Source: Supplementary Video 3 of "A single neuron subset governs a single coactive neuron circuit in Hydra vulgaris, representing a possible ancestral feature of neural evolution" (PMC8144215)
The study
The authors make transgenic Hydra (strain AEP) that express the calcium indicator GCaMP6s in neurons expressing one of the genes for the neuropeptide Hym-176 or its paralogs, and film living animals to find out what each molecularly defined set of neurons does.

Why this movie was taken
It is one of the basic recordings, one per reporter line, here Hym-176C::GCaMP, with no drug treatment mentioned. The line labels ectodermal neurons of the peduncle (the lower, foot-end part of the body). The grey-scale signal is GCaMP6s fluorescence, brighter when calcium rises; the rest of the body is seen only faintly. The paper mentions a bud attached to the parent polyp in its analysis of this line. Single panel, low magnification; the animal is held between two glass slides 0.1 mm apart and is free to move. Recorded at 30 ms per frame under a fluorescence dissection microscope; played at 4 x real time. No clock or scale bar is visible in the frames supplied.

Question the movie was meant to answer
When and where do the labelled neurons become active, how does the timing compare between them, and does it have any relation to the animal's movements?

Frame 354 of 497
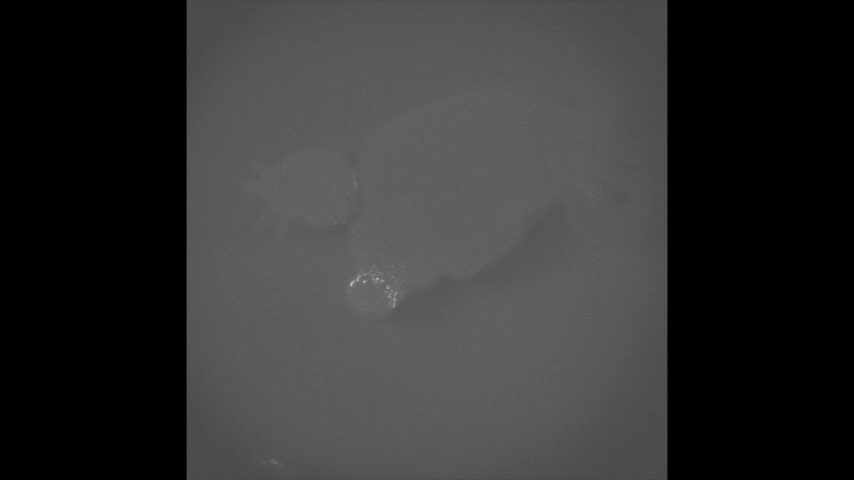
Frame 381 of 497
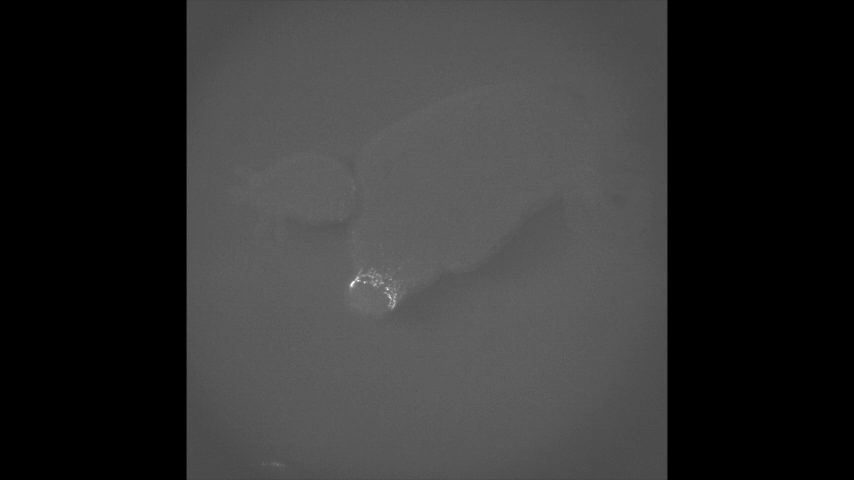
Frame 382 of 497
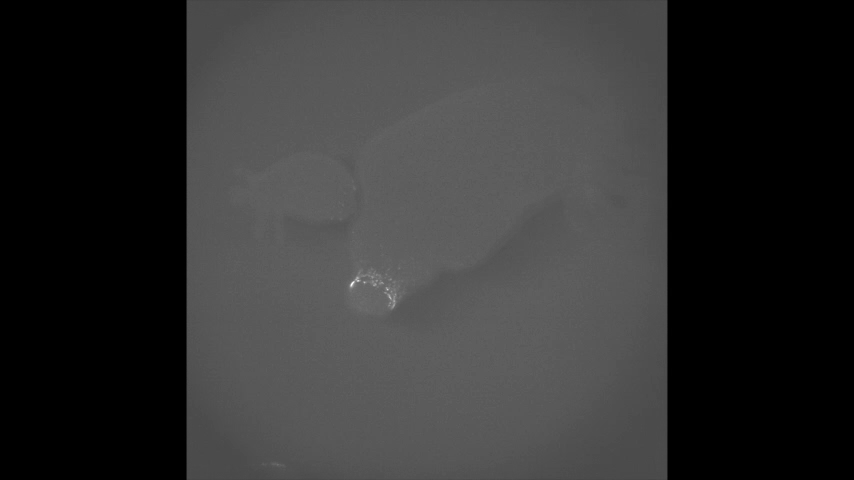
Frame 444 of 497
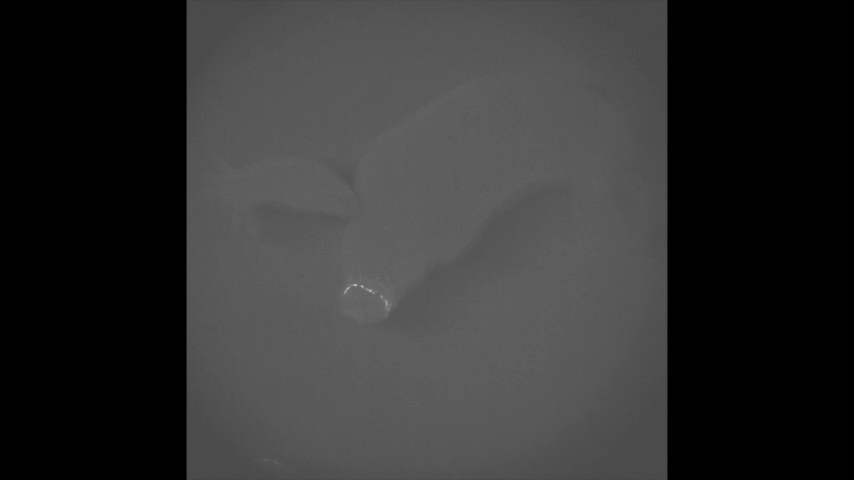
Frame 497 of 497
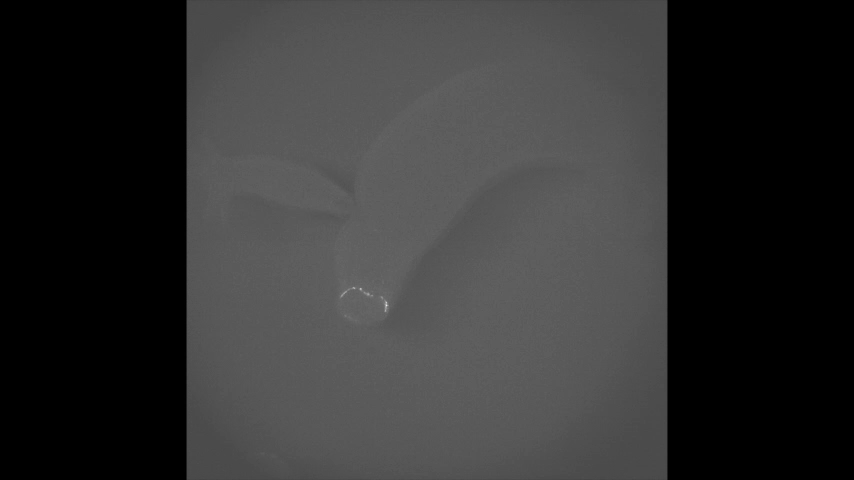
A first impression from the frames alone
A thin row of cells at the foot boundary stays bright after the rest of the net has faded. By 426 to 497 the signal has collapsed from a broad band of scattered neurons to a beaded line bordering the foot knob. No such line is visible in the elongated animal at frames 1 to 86, so the silent state after the burst differs from the one before it. The row could be a distinct subset with tonic calcium during elongation or slower clearance, perhaps tied to foot tone or attachment. Higher reporter level or the foot now being viewed more end-on are strong alternatives.

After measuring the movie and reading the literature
Foot-edge nerve cells stay bright after the burst
In one Hydra, after the foot nerve net stopped firing together and went dark, a row of labelled cells at the edge of the foot kept a raised calcium signal, and one small stretch of that row flashed twice on its own.

A Hydra's lower stalk carries a net of Hym-176C neurons that fire together and shorten the animal. The first reader noticed that a line of cells at the foot edge stays lit after the last firing. The line is real. Why it stays lit cannot be settled here: no movie has a calcium-independent reference, a second burst, or a marker for these cells.

I measured it in Movie 8, the same recording enlarged, so this is still one animal. From 37 to 51 s the net directly above the row faded with a time constant near 5 s, while the middle of the row went from 19 to 29 and back to 23 grey levels. Split into stretches, 4 of 5 kept most of their signal in at least one peak and 1 of 5 decayed to a third; of 10 starting points in the net, none kept its level. Slow clearance therefore fits the left edge but not the whole row.

One stretch, at the right end, flashed at 40.5 and 47.8 s. Motion-corrected difference images place both flashes there and nowhere else, while the same method lights the whole net at the 34 s spike. My arc tracking also produced three false steps in the net, which I traced to tracking slips, so I rely on the images.

The foot turns toward the camera, which could explain part of the slow rise. But before the burst the front margin was visible and faint, 9-12 levels against about 50 later, apart from one bright pair at the right edge.

Elsewhere support is thin. In the Hym-176A animal one margin cell rose while 3 of 3 proximal cells dimmed; a second margin spot humped and fell. The Hym-176D movie shows no lasting row. Two others could not test it.

The authors' Fig S2C already plots the persistence: edge cells 8-11 and 13 stay raised, and cells 8 and 2643 rise after the last marked spike, though proximal cells 205 and 174 show small late rises too. Fig 2G shows a decaying cell and stops near 42 s. The text does not discuss it. The nearest other paper opened reports synchrony of these neurons.

Best reading: some foot-edge cells have their own calcium time course after the burst. A separate subset, extra input, stretch, or ageing cells near the shedding edge all remain possible. Test: a Hym-176C red-nucleus, green-calcium animal, foot held side-on, through several bursts.

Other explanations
Slow clearance: about 0.1 as the whole account. Fits the left edge (97 to 34). Against: middle stretches rise without a net spike and there are 2 abrupt flashes.
Reporter level plus end-on view of the foot: about 0.1 as the whole account. The disc turns toward the camera after about frame 291, and the slow rises in the middle of the row could be geometry, stacking or sliding along the arc. Against: flashes in a steady foot; margin in view and dim before the burst; the paper's tracked cells start near 0.
Old, stressed or dying cells at the shedding edge, or blue-light stress: about 0.15. Not excluded by any movie.
Mechanical pull during re-extension: about 0.1 (inference). Fig 2G shows net length rising from about 15 to 32 s and falling by 42 s, so the persistence does not simply follow peduncle lengthening; local strain at the margin was not measured.
Tracking error: low for the flashes, possible for single traces in Fig S2C and for my merged followers.

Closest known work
Nearest opened: PMC8144215 (source). Same cells, same recording, persistence already plotted in Fig S2C. Left as new: that the persistent cells form the foot-edge row, and that 2 flashes occur in it outside the shared spikes.
PMC11452936 (opened, passages): Hym176C-driven tdTomato with pan-neuronal GCaMP7s in the foot; reports ec5 neurons as synchronous members of the contraction-burst circuit; passages read mention no persistent foot-edge row.
PMC10942621 (opened, passages): more nerve cells in a band just above the basal disk; anatomy only in the passages read.
PMC8324302, PMC7452734, PMC10907378: abstract openings only, not checked for this.
Four searches found no report; this is weak evidence of absence.

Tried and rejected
Duplicate frames: none. Field brightness drift: only about 29 to 28. Glare onto the disc: real at the 34 s spike, so values are relative to the disc. Plain band mean: spoiled by dark tissue, 95th percentile used. False alarms in the new count: 3 of 10 net starting points also gave steps above 8 grey levels. Inspection shows two are one follower recovering from a one-frame dip at 46.5 s and the third an abrupt arc relocation near 38.3-38.6 s; so arc steps alone are not proof, and the flash claim rests on the arc-free difference images. Robust SD values are for those windows, not corrected for search. First crops missing the foot were redone; one script ran out of memory. Movie 10 foot trace follows spikes and rarely rests.

